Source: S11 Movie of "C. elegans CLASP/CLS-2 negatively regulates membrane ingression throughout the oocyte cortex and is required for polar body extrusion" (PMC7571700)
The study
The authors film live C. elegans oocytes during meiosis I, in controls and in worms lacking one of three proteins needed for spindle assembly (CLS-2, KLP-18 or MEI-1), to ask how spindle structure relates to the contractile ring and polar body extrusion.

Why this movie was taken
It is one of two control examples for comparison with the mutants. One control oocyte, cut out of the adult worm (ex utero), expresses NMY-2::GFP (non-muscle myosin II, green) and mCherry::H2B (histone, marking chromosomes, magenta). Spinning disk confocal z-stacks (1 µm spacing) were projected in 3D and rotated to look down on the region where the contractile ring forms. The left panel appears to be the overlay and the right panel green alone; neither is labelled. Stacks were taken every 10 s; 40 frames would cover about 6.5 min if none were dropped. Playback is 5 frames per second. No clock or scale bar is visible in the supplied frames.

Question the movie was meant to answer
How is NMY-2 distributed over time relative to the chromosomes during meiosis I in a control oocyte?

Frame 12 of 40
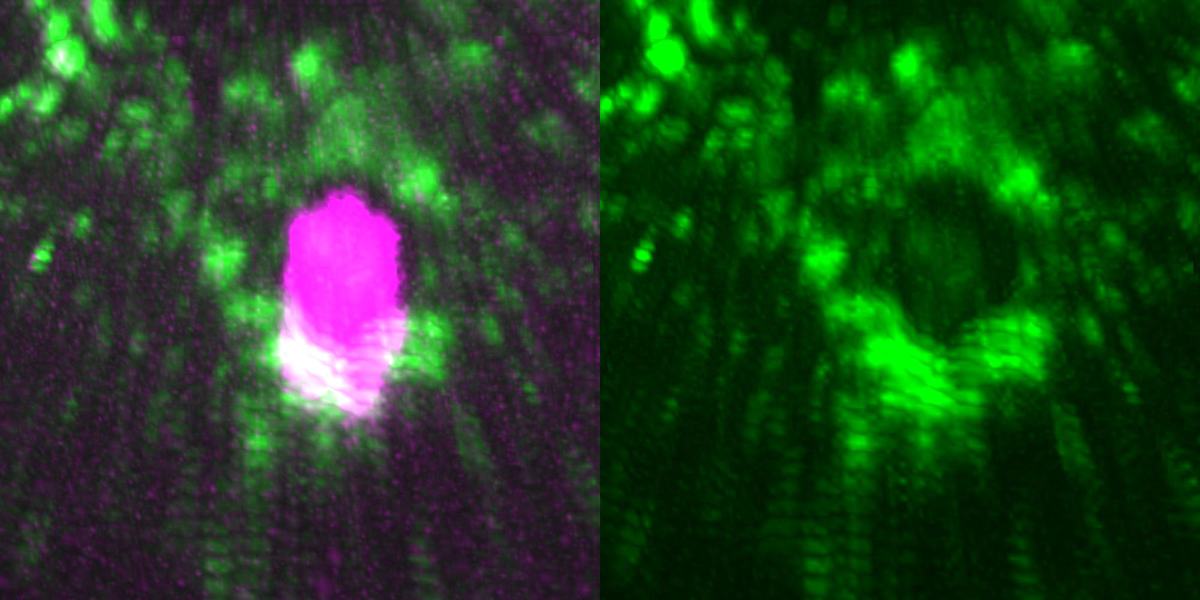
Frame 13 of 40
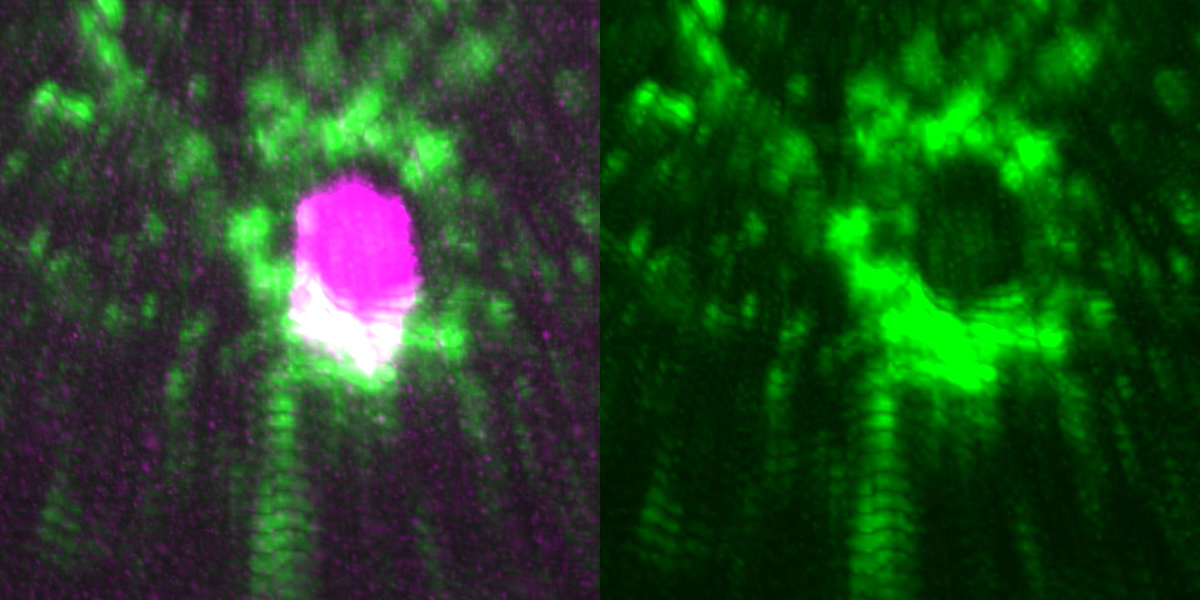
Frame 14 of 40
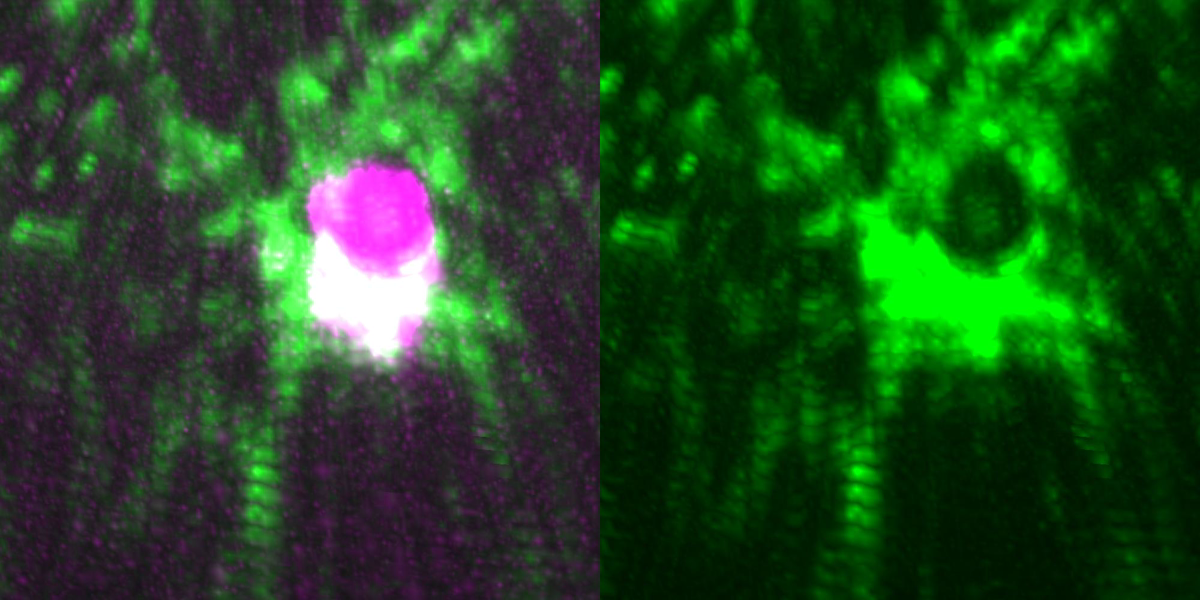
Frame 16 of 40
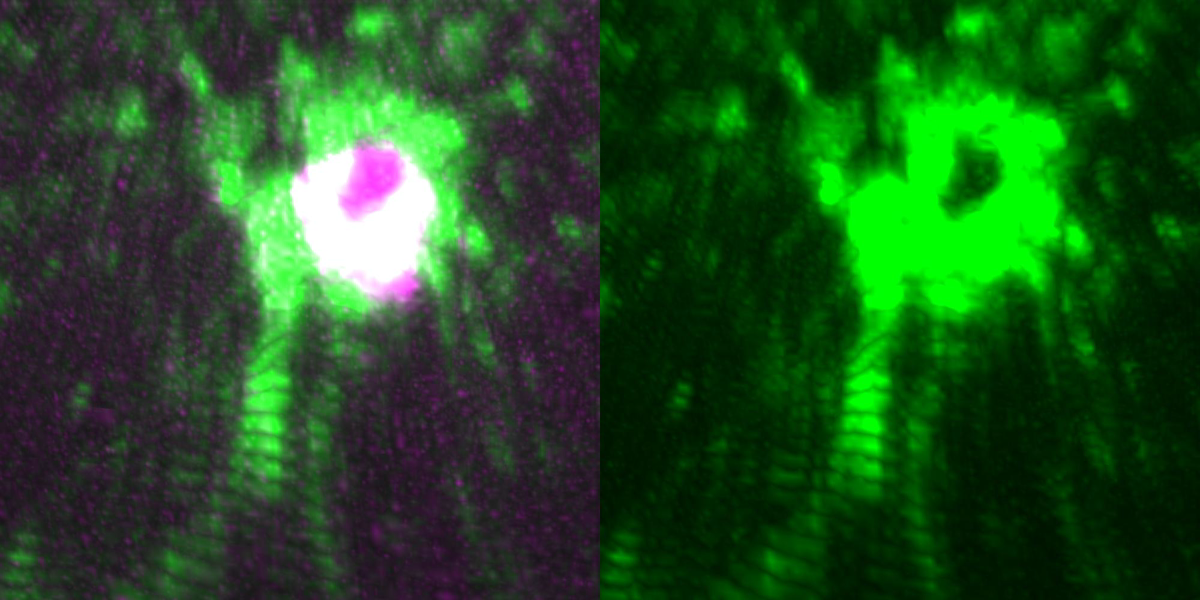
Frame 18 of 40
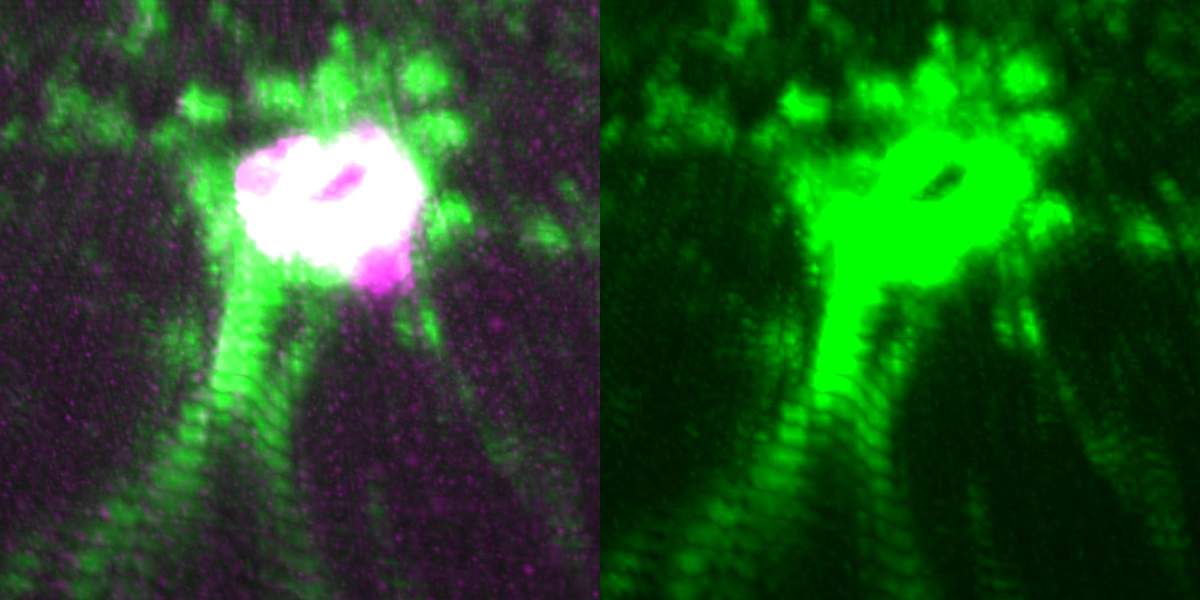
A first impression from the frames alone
The homolog axis may turn mostly in one rotational direction, adding up to more than a half-turn in view. Seen: the H2B mass is elongated along one axis at frames 12-13. The emerging lobes lie obliquely at frames 18-22 and nearly side by side at frames 27-30. The farther, myosin-poor set then passes over the top of the other (frames 36-37) and reaches its opposite side (frames 38-40). By eye the axis turns in the same sense in most intervals, with brief reversals near frames 30 and 34. The notes treated these as separate tilts and a final quarter-turn. Established: the C. elegans zygote cortex produces chiral actomyosin torque. Inference: a handed cortical flow or a twisting furrow could turn the spindle or polar body while the ring closes. A three-dimensional tumble seen in projection could look the same. Set identity across frames 34-36 rests on continuity alone.

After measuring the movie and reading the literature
Apparent half-turn of chromosomes: likely swapped identities
In one worm egg the two chromosome sets seem to turn past a half-circle as the polar body forms, but a second view of what is almost certainly the same egg indicates that the axis tumbled through the line of sight and returned with each set on its original side.

The decisive test, 3D tracks from raw stacks across S11 frames 34-37, cannot be run. My conclusion concerns one oocyte, from two published projections.

When a worm egg sheds its first polar body, two chromosome sets separate through a closing myosin ring. The first reader thought the line joining them turned mostly one way, by more than a half-turn, perhaps through handed cortical torque.

In frames 20-34, where both lobes are resolved, the axis went from -22 to +19 degrees: net 41, path 144, with 8 of 14 steps counter-clockwise and 6 clockwise. Before frame 20 no axis can be measured; the early elongation lies near the stretched z direction. The rest of the half-turn depends on who is who across frames 34-36. There lobe separation falls from 141 to about 40 pixels and rises again, so the projected angle is undefined.

The left oocyte of S23, an unrotated projection, is almost certainly the same oocyte: lobe offsets and positions correlate at 0.954 and 0.929, both best at a three-frame shift, and the times printed in Figs 4A and 6C agree. S23 shows the axis almost along S11's line of sight at S11 frame 36. It also shows one round set about twice the area of the other, 214 against 115 pixels before the crossing and 227 against 105 after. Its side matches S11's compact lobe at 4 of 4 frames (37-40), one of them by splitting a merged blob. That assignment reverses the reader's, and the net change from frame 20 to 40 becomes +7 degrees, not about 187.

Some evidence goes the other way. Myosin stays over the lobe that the reader's identity predicts, angles at 36-37 continue smoothly, and area in S23 depends on orientation. S23 also shows sustained one-way tilts, for example -81 to -4 degrees over its frames 10-19, so the motion is more than rocking. I put the identity swap at 0.85.

What is seen is a large tilt and tumble. Its cause is untested; cortical lobes retract at the same time, but no flow or force was measured. A shared handedness is not seen: both other measurable ring-down oocytes, S12 and S21, drift clockwise, with view sidedness unknown.

The passages and figures opened (Figs 4, 6, S7, S14) do not report an axis turn. Fig 5 and S15 Fig, anillin controls, were not opened because the call limit was reached. The nearest paper opened, PMC10569601, uses the same view and yielded no such claim; chiral skew is known for AB cells. Nothing new remains that this evidence supports.

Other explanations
(a) True cumulative turn over 180 degrees in S11's plane: 0.08. For: smooth angle continuity (19, then 51, 69) and the myosin staying over the lower lobe. Against: the sets would have to exchange size and shape within about 20 s in S23 (f33-35); 6 of 14 earlier steps go CW.
(b) Handed torque giving only the +41 degree drift of frames 20-34: 0.04; compatible with the identity swap. For: the net drift exists in projection, and S23 shows sustained one-way tilts. Against: 2 of 2 other measurable oocytes drift CW; S11's out-of-plane fraction ranges 0-0.75, so angle change mixes with tilt. View sidedness in Imaris is unknown, so handedness is only weakly tested.
(c) Virtual camera turned during the movie: below 0.03; S11 x positions follow the unrotated S23 view at one fixed offset (r 0.93-0.95).
(d) S11 and S23-left are different oocytes: below 0.02; correlations, printed times and end-point shapes all match.

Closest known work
Nearest opened: PMC10569601 (by keyword), a follow-up with Imaris-rotated ring-centric views in control and mutant oocytes. Same kind of view; searches for rotat, chiral, tilt and swing found no handed axis turn.
PMC7394549 (opened by keyword): chiral counter-rotating flows skew division axes of AB cells with consistent measured handedness; same candidate mechanism, but mitotic embryonic cells, and essentially no counter-rotation in P0.
PMC4269833 (opened by keyword): chiral torque in the zygote cortex (a check abstract); no match to oocyte, meiosis or polar body.
PMC8448345 (abstract only): mouse MII spindle rotates from parallel to perpendicular; a tilt, not a turn about the ring axis.
PMC6803361 (abstract only): rotational flow in compressed embryos.
Left as new: nothing that the evidence supports.

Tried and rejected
Block matching of green puncta for a cortical frame: motions inconsistent, cables dominated, not used. First two-ellipse fit gave no output; a coarser one worked. Midbody position along the axis varied (0.33-0.66 before, excluding the merged frames; 0.22-1.17 after) and does not identify the sets. S11 H2B is clipped at 255, so intensity identity was impossible. The S23-middle tracker jumped to a different H2B object in frames 19-28; those numbers are discarded. S21 lobes are merged before frame 20. No further calls were available for the check round; nothing new was run.

